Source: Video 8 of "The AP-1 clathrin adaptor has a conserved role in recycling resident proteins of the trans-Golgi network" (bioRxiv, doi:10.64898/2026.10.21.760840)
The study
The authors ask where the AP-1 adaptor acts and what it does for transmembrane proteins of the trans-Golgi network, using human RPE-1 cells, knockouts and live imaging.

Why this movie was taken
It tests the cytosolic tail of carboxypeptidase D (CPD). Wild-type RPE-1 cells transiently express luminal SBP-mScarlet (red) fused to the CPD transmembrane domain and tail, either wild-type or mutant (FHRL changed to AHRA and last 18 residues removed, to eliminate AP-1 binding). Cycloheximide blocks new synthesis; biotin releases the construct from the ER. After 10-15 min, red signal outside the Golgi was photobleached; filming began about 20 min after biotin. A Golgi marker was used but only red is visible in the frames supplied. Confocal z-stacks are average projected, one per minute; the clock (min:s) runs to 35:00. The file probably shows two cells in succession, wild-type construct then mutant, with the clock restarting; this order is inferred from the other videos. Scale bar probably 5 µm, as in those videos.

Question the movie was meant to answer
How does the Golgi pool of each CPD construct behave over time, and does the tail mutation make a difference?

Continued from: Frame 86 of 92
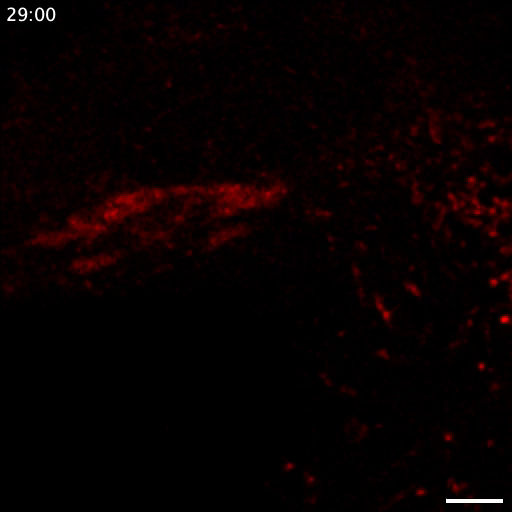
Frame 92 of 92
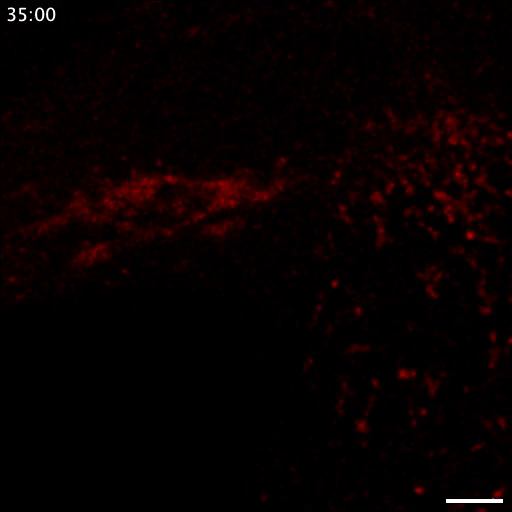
The Golgi ends the recording with a dim remnant of its mutant CPD pool, roughly a fifth of its starting signal, and is still draining: from 29:00 to 35:00 the ribbon loses about another fifth of what was left and grows grainier, yet its long side and the two short strands beside it remain recognisable. A steady fractional loss is enough to explain the remnant, although some reporter held or returned without AP-1 binding is not excluded.

Outside the ribbon, the crowd on the far flank persists and brightens slightly while its members rearrange every minute, with short rods and beaded tracks rarely lasting into the next frame. Probably these are mobile carriers and endosomes exchanging cargo. By 35:00 puncta also spread more widely between the crowd and the ribbon, but their direction is unresolved. The diffuse haze now joins the flank to the cytoplasm around the nucleus, so the flank is probably part of this cell.

Against the persistent wild-type pool, this loss favours AP-1 keeping CPD in the Golgi through its tail rather than driving its export. Intra-Golgi recycling, the AP-1 route described in yeast (PMC12458367), and retrieval from endosomes would look alike here, and one cell per construct and the broad tail deletion limit the conclusion.

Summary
The Golgi holds membrane proteins by balancing export in carriers against recycling and retrieval, guided partly by cytosolic tails. Biotin sent CPD reporter from the ER to the Golgi as a single wave, and cycloheximide prevented refilling. In the first cell, labelled as carrying the wild-type construct, the ribbon ended only about 6% below its starting signal after 35 minutes. Its links thinned, seemed to part and returned within minutes (for example 13:00 to 15:00), and bright peripheral puncta became fewer. A dip of about a third near 19:00 affected ribbon and puncta alike and had reversed by 22:00, so it was not export.

In the second cell, the mutant tail still allowed ER exit and Golgi loading. From the first minutes the ribbon lost reporter, obviously by 05:00, while puncta and rods multiplied outside it and a diffuse haze spread over the whole cell, including over the nucleus. The drain kept a nearly constant fractional rate, with a half-time near 13 minutes, and left roughly a fifth of the pool in a recognisable ribbon at 35:00. The Golgi therefore persisted while its cargo left, probably in carriers that fed endosomes and the cell surface.

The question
The wild-type CPD pool persists for 35 minutes (frames 11, 24, 36 and 46), whereas the mutant pool largely drains (frames 57, 64, 75 and 92). The tail mutation thus makes a clear difference in these two cells. In the mutant cell the whole field lost only about 13% of its signal while the ribbon lost about four fifths, so the reporter was moved rather than bleached. This favours the tail keeping CPD in the Golgi over driving its export.

The movie answers the mechanism only partly. It shows one cell per construct, a few per cent of each ribbon is clipped on the display at the start, and removing 18 residues may disturb other adaptors. It cannot separate intra-Golgi recycling from retrieval out of endosomes.

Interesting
1. The wild-type cell's Golgi repeatedly loses and regains ribbon links within one to three minutes, and a central domain rounds up and rejoins by 32:00. Cisternae may separate and refuse, or thin tubules may persist unseen. Remodelling is fairly certain; true severing is not. Faster volumetric imaging, with bleaching of one domain to test continuity, would decide.

2. Mutant reporter gathers both as puncta and short rods on one flank and as a smooth haze across the cell. The puncta are probably carriers and endosomes, and the haze probably plasma membrane, since it also lies over the nucleus and ends at the cell edge. I am confident of the build-up, less of the compartments. Surface labelling of the luminal tag, endosome markers, photoactivation of the Golgi pool and nocodazole would test this.

3. The mutant drain shows little sign of stopping: the ribbon loses a similar fraction in successive intervals, so the dim remnant at 35:00 may simply be the tail of an exponential decay. Weak AP-1-independent retention or late-arriving cargo could still add to it. Longer filming with cis-Golgi and TGN markers, plus rebleaching the remnant to detect return, could distinguish them.

